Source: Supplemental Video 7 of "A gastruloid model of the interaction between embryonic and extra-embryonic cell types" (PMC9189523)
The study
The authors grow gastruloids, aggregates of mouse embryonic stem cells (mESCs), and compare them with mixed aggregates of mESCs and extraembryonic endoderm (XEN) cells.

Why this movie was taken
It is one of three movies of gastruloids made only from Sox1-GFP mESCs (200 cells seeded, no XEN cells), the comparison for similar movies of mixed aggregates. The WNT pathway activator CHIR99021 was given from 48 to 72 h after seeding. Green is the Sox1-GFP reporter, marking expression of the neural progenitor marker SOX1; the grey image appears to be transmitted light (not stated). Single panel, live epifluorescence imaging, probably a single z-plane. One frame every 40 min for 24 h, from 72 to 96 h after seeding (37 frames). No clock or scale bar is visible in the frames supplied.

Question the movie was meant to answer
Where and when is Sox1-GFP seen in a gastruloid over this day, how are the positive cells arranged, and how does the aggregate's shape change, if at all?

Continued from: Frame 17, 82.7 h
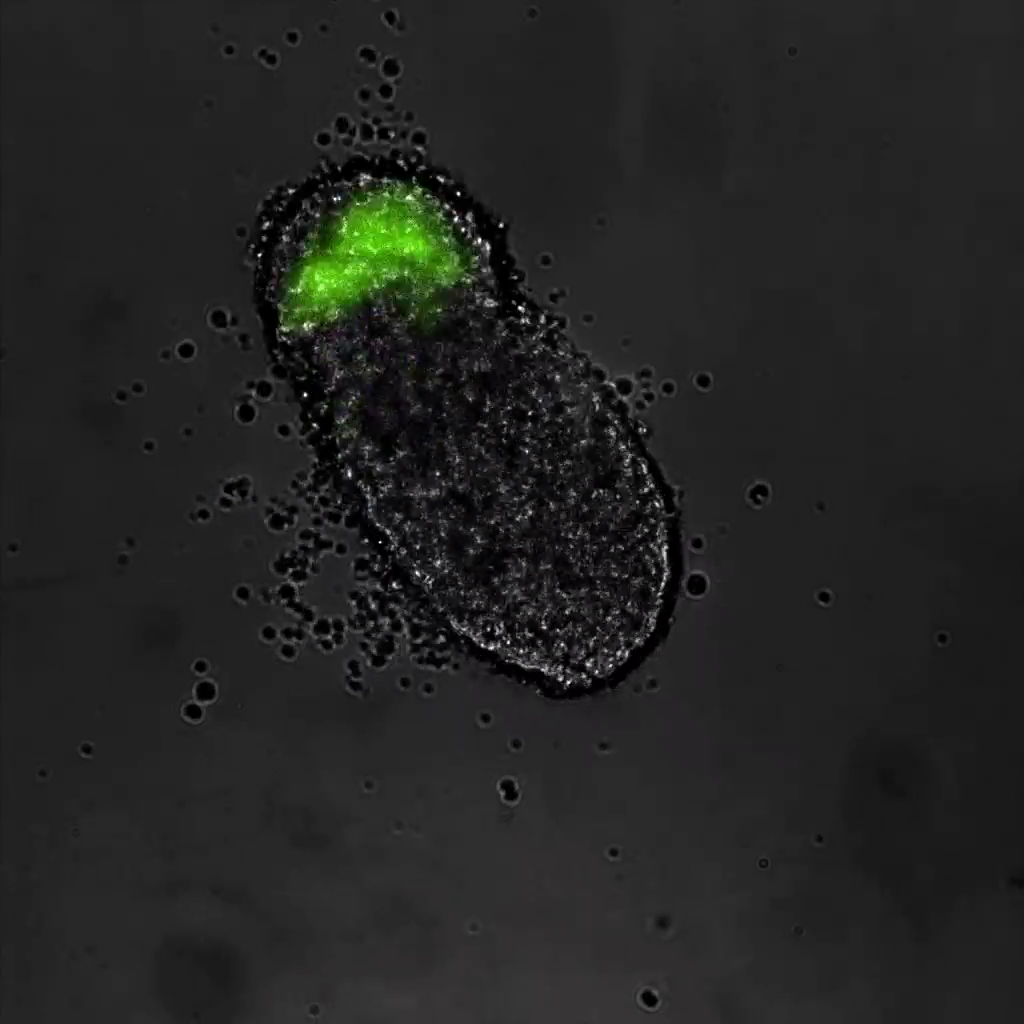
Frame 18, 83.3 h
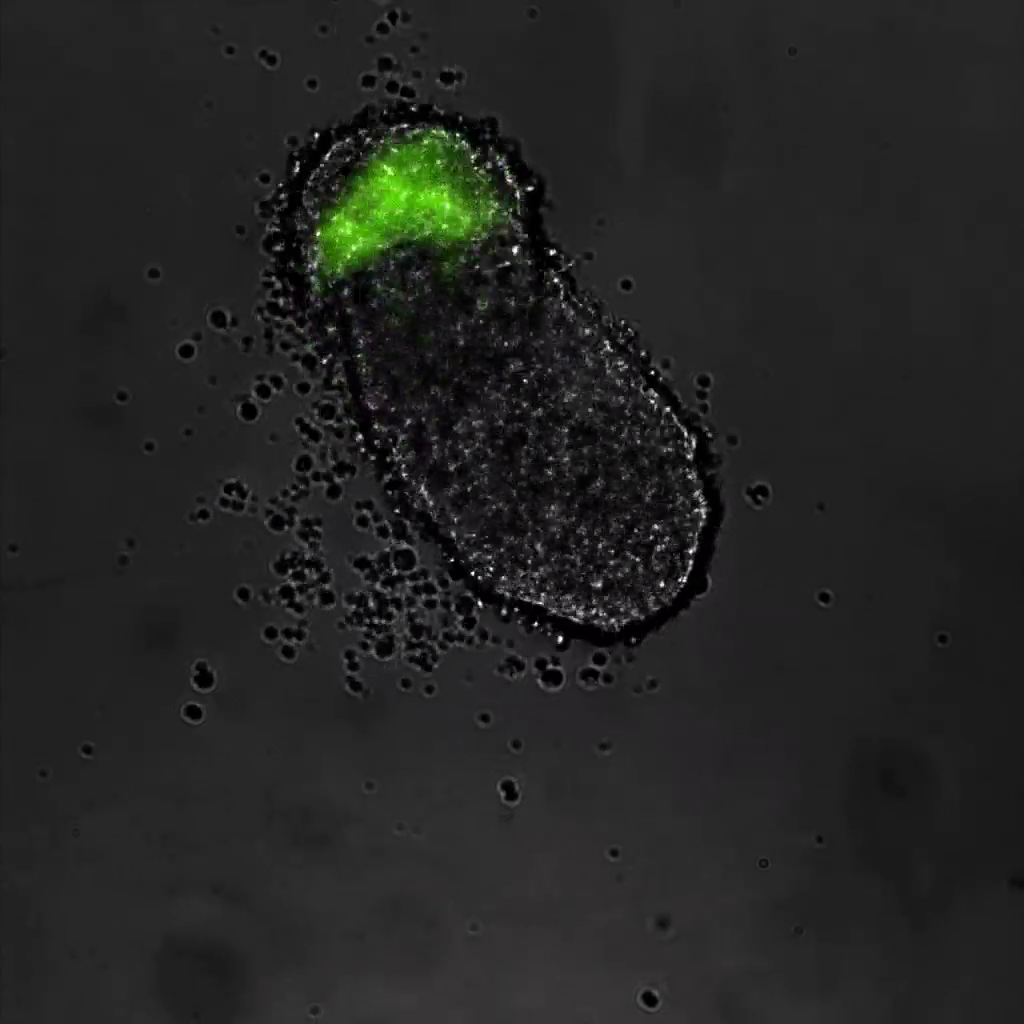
The gastruloid now drifts almost as a rigid body, Sox1-GFP end first and away from the flank with the most round bodies, while keeping nearly the same axis. Distant debris stays put, so this is displacement of the aggregate; its length and width hardly change, so the longer form seen at 82.7 h is holding without measurable further elongation.

Round bodies now lie in a trail where the departing flank and GFP-negative pole had been. Uncovering accounts for most of them, so their greater number is not good evidence of a shedding burst. Others remain clustered around the neural lobe after it moves, suggesting that some shed or dying cells still adhere there.

The Sox1-GFP cells keep their crescent and concave border through the move, with no second centre. The indentations beside this border look sharper, consistent with a tension or adhesion difference between the populations, though slight rolling or a focus change could contribute.

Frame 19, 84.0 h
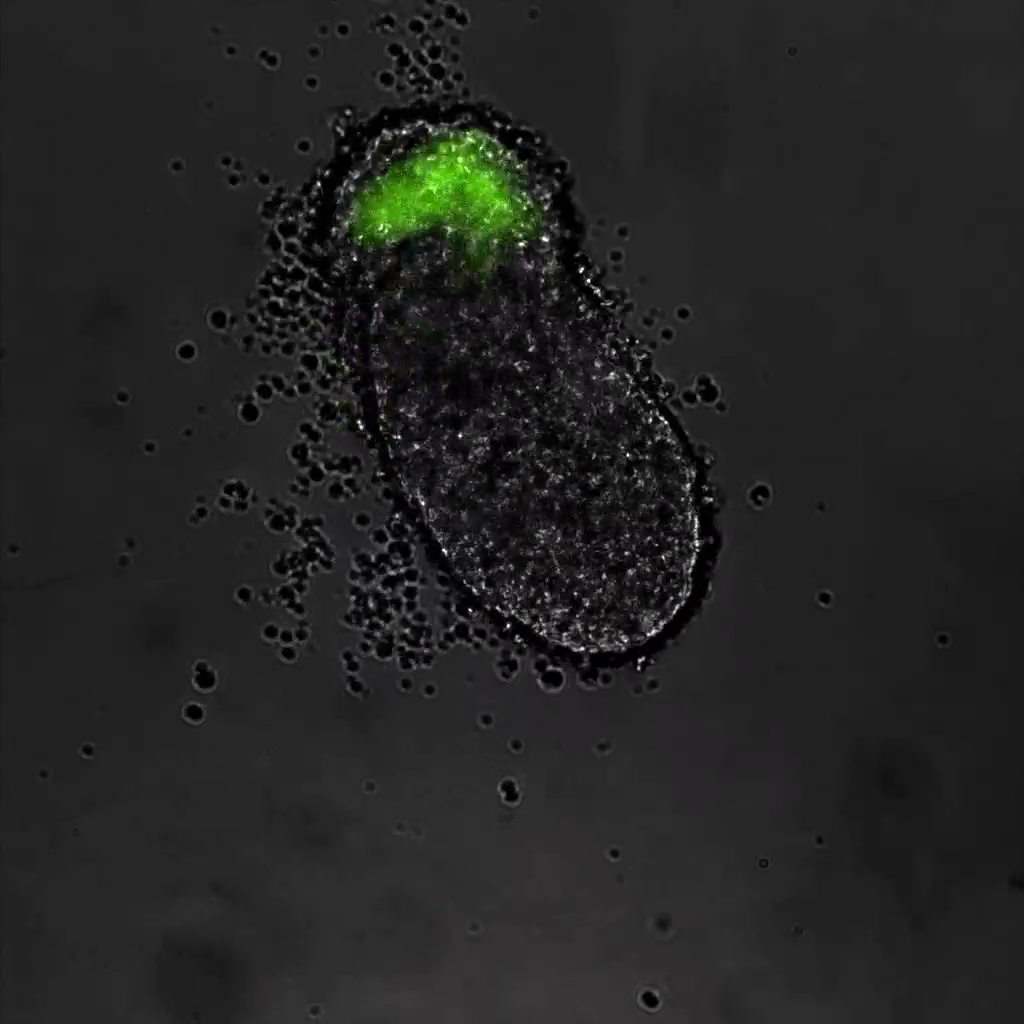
The gastruloid keeps turning: its Sox1-GFP end swings away from the flank with most round bodies, while the GFP-negative pole shifts slightly the other way. Overall length hardly changes, so further elongation is not evident.

The Sox1-GFP crescent appears to turn more than the body axis. Its long flank arm shortens and a dim tongue on the other side reaches further into GFP-negative tissue, while the waist smooths on the flank being left. The neural lobe may be realigning with the body, or the aggregate may be rolling. The tongue was already faintly present, and GFP accumulates slowly, so cell rearrangement or a new section is likelier than fresh Sox1 activation. Total visible signal in fact falls by about 15% in these 40 minutes, faster than stable GFP is likely to decay, so part of the fall is probably cells rolling out of view or focus. The border is still interlocked, and no second centre forms.

Round bodies left beside the departing flank fit uncovering, but those gathering beyond the neural tip lie in medium that was open before. They probably detached from this end or drifted in, which favours continued cell loss without proving a burst of death.

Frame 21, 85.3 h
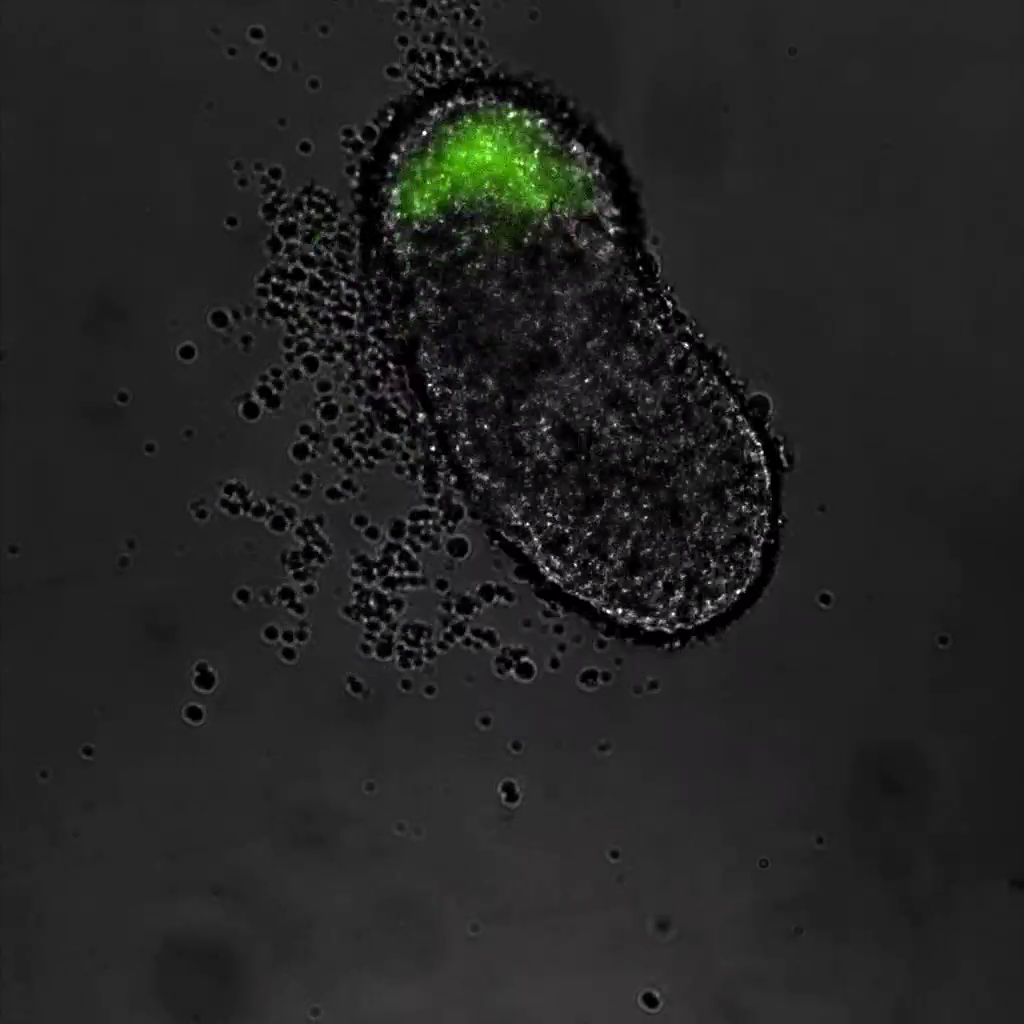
The gastruloid mostly slides as a body away from its most heavily littered flank, slightly at first and then faster, with a shift toward its neural end in the last 40 minutes. Axis and length hardly change, so the turning seen at 84.0 h has paused and elongation is still not evident. The departing flank exposes a dense band of round bodies, while the advancing flank sweeps up or covers those ahead of it. Their redistribution again fits loose, shed cells and needs no new burst of death.

The Sox1-GFP cells now form a more even, dimmer cap across the neural end. Total visible signal is down to about half of that at 72.0 h, and the domain is smaller although the body around it has grown. Fewer reporting cells, dilution, lower Sox1 activity, bleaching and thicker tissue above the cells are all possible, so this is not proof of Sox1 shutdown.

Their tongue into GFP-negative tissue shortens and dims, although the border remains concave. Such a quick retreat suggests that the tongue was partly a matter of which section was in view, weakening any reading of it as invading neural cells; local sorting remains possible. The waist on the advancing flank is clearer again, but a focus change around this lobe makes active constriction uncertain. No second Sox1-GFP centre forms.

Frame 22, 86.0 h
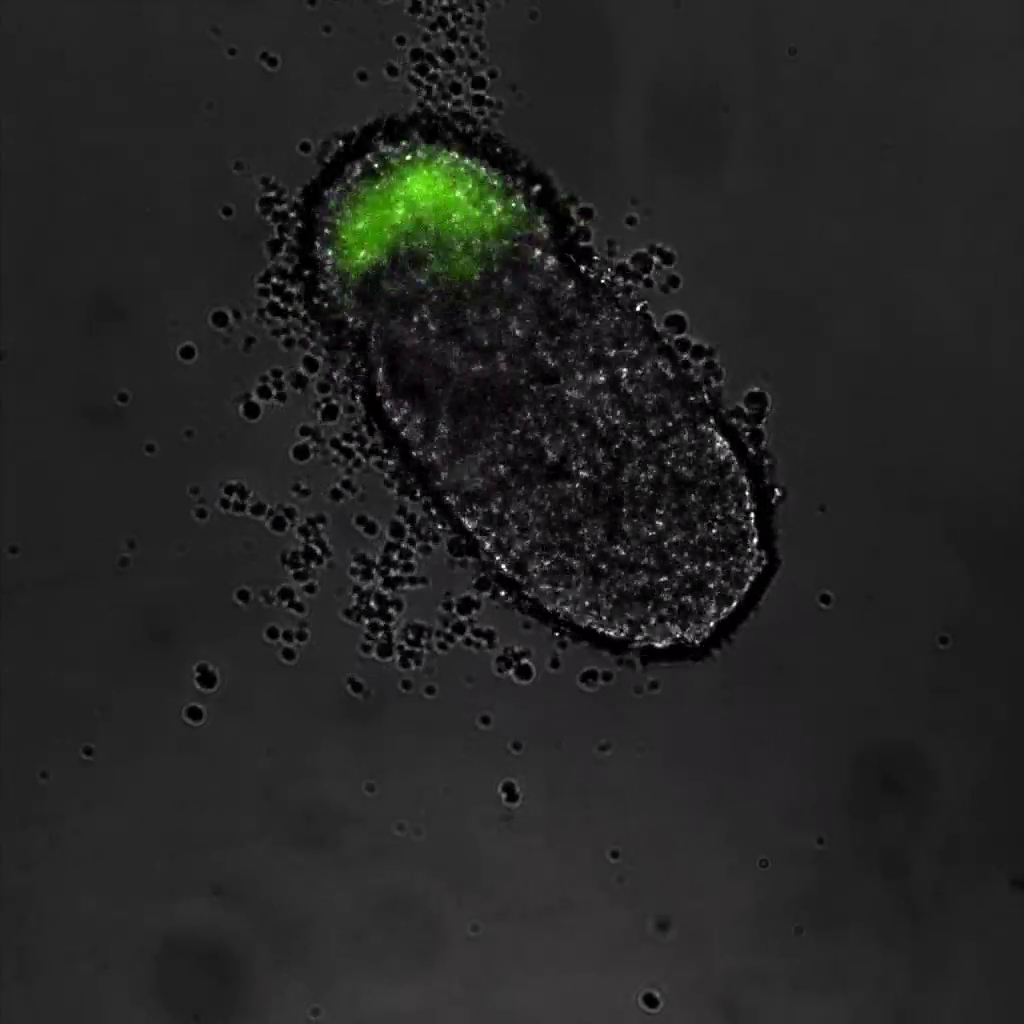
The gastruloid reverses its last slide: the Sox1-GFP end swings back over the heavily littered flank while the GFP-negative pole shifts slightly the other way, tilting the axis by roughly 10 degrees. Length barely changes, so this is more rocking of a loosely held aggregate rather than elongation. The returning lobe covers or pushes aside many round bodies, while others appear along the departing flank. Some of these lie just beyond its former edge, so they probably came off the surface or were dragged along; uncovering alone does not explain them.

The Sox1-GFP crescent turns with the lobe and keeps its main features: a brighter arm along the littered flank, a dim patch projecting into GFP-negative tissue, and no second centre. The neural domain is therefore holding together as the aggregate moves. Its concavity looks deeper, and the indentation shifts to the littered flank as the opposite waist straightens. Bending at the junction could do this, but so could rolling, so a fixed constriction between the populations is not established.

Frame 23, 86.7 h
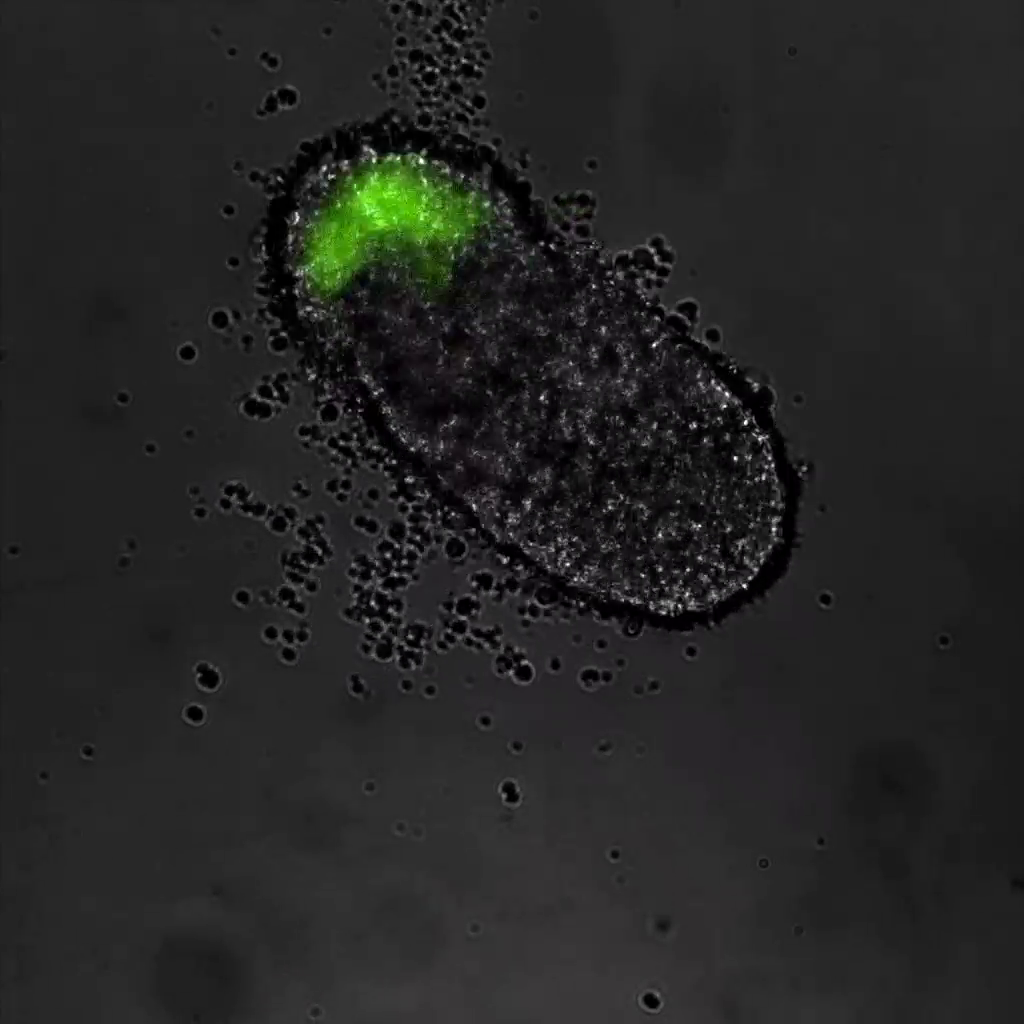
The gastruloid keeps turning in the direction it took at 86.0 h: its Sox1-GFP end swings further over the littered flank as the GFP-negative pole moves the opposite way, tilting the axis by about another 10 degrees. Length hardly changes, so this is again pivoting of a loosely held aggregate, not elongation.

The Sox1-GFP cells now form a clearer two-pronged arch, with a bright arm along the littered flank and a shorter, dimmer prong, both around GFP-negative tissue. This pattern has survived two successive turns, which modestly favours real interlocking of the populations, although the deeper cleft could still reflect a new section. The signal is somewhat brighter, but that could come from focus or tilt as easily as from GFP accumulation. No second centre forms.

A shallow indentation returns to the flank opposite the littered one, so the waist shifts with orientation and remains weak evidence for active constriction. Round bodies are covered ahead of the turning ends and exposed behind them, as expected for loose, shed cells.

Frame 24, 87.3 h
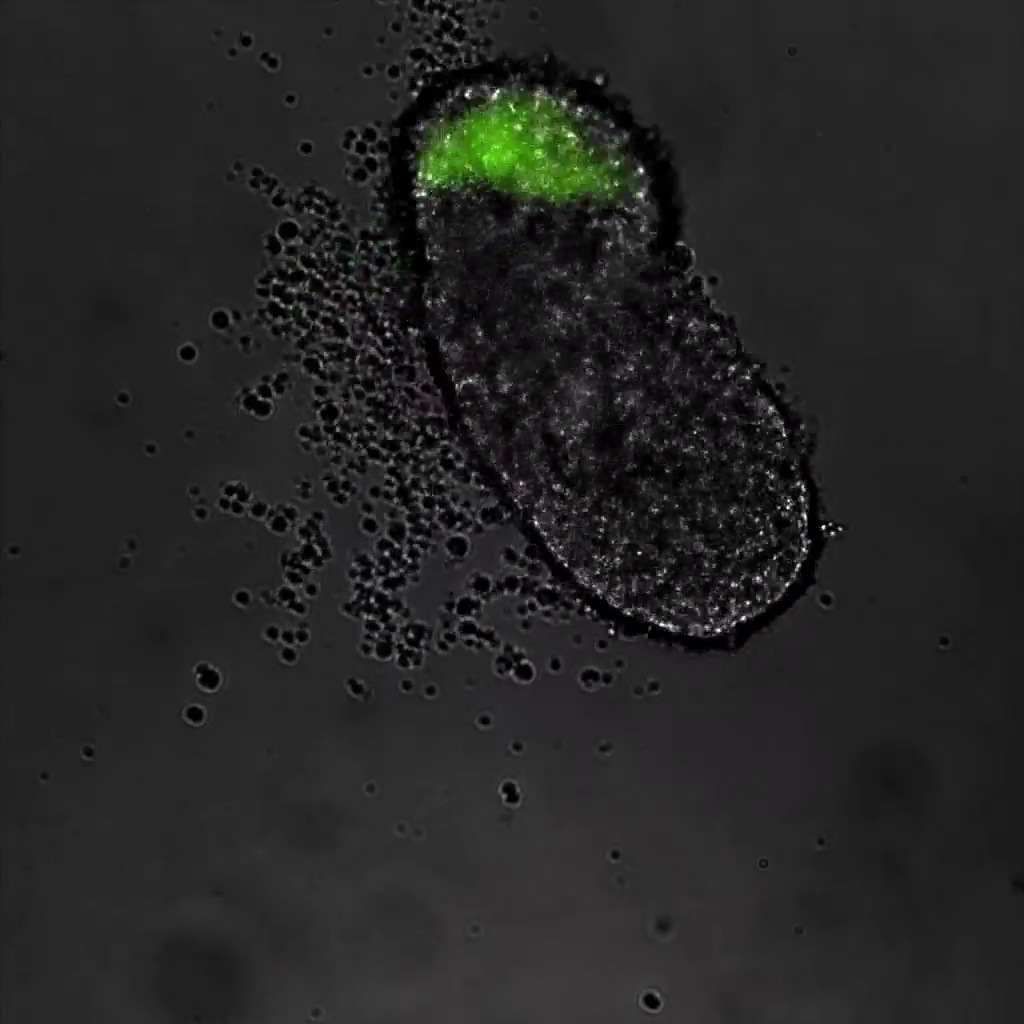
The gastruloid swings back, undoing its last turn: the Sox1-GFP end leaves the littered flank and moves outward, while the GFP-negative pole shifts only slightly. The axis turns by roughly 15 to 20 degrees with little change in length, so this is again rocking of a loosely held aggregate rather than elongation.

The Sox1-GFP cells now form a compact cap with a nearly straight, slightly oblique border. The long arm and the cleft between the prongs are gone. Losing them within 40 minutes of a turn is hard to explain by cell migration, so rolling into a new section is likelier, and I withdraw the extra support I gave at 86.7 h for real interlocking. The slightly lower brightness is no evidence of Sox1 shutdown, and no second centre forms.

A dense field of round bodies lies where the lobe had been, mostly uncovered rather than newly shed. The indentation on the opposite flank near the border persists, now deeper, but tilt could exaggerate it.

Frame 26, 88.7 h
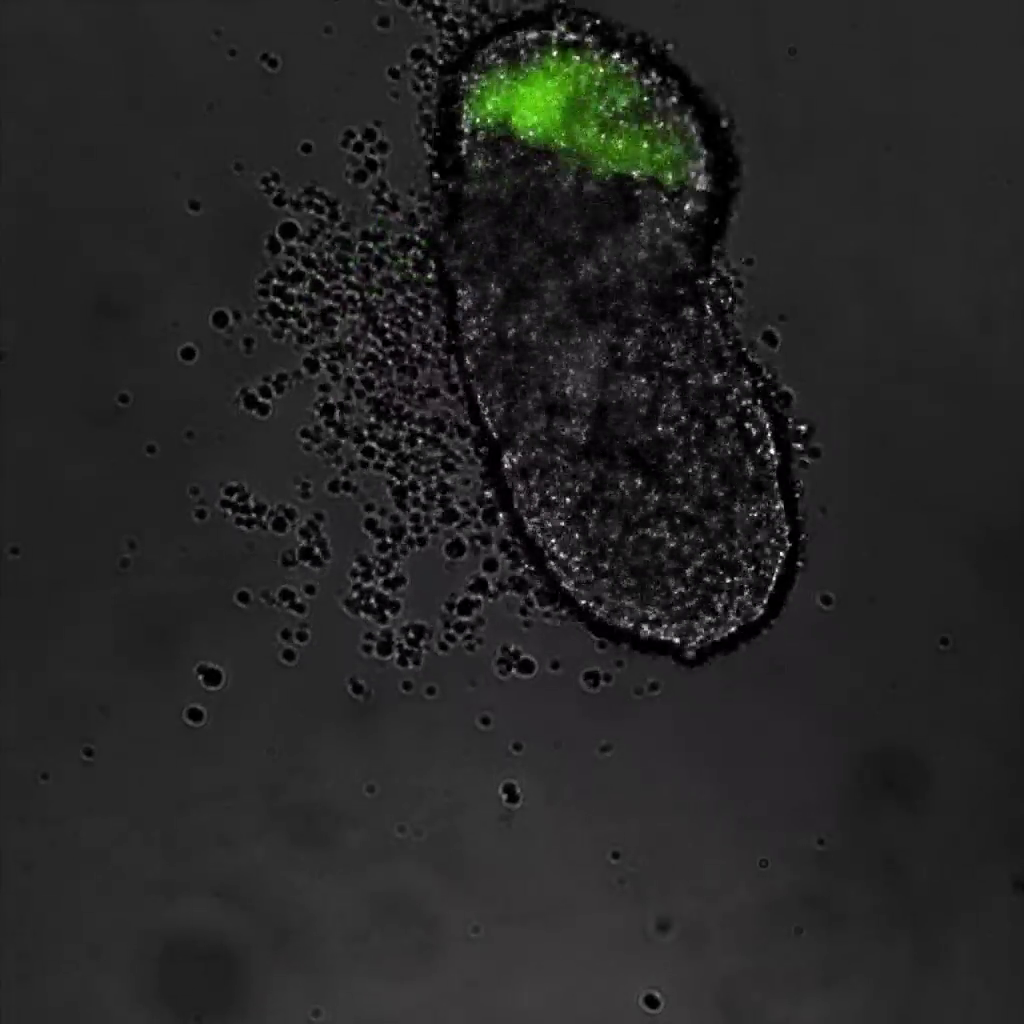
The gastruloid turns about another 10 degrees in the direction begun at 87.3 h, and this time it also looks longer. Its Sox1-GFP end moves outward while the GFP-negative pole shifts slightly the opposite way, making the aggregate about 4 to 5% longer over the two steps with no narrowing. Gradual lengthening fits continuing axial elongation, since the aggregate is by now about twice as long as wide, but uncurling at the waist or levelling of a tilted axis could give a gain this small.

The indentation on the flank away from the litter deepens into a distinct notch, so the neural end looks like a separate lobe. The notch lies clearly behind the Sox1-GFP border, within GFP-negative tissue, which weakens my earlier idea that it marks tension where the two populations meet.

The Sox1-GFP cells remain a compact cap whose border turns with the lobe, and no second centre forms. The bodies on the littered flank carry no convincing GFP; the faint flecks among them lie where the bright lobe had just been and are a video-compression remnant, so nothing shows that neural cells are being shed.

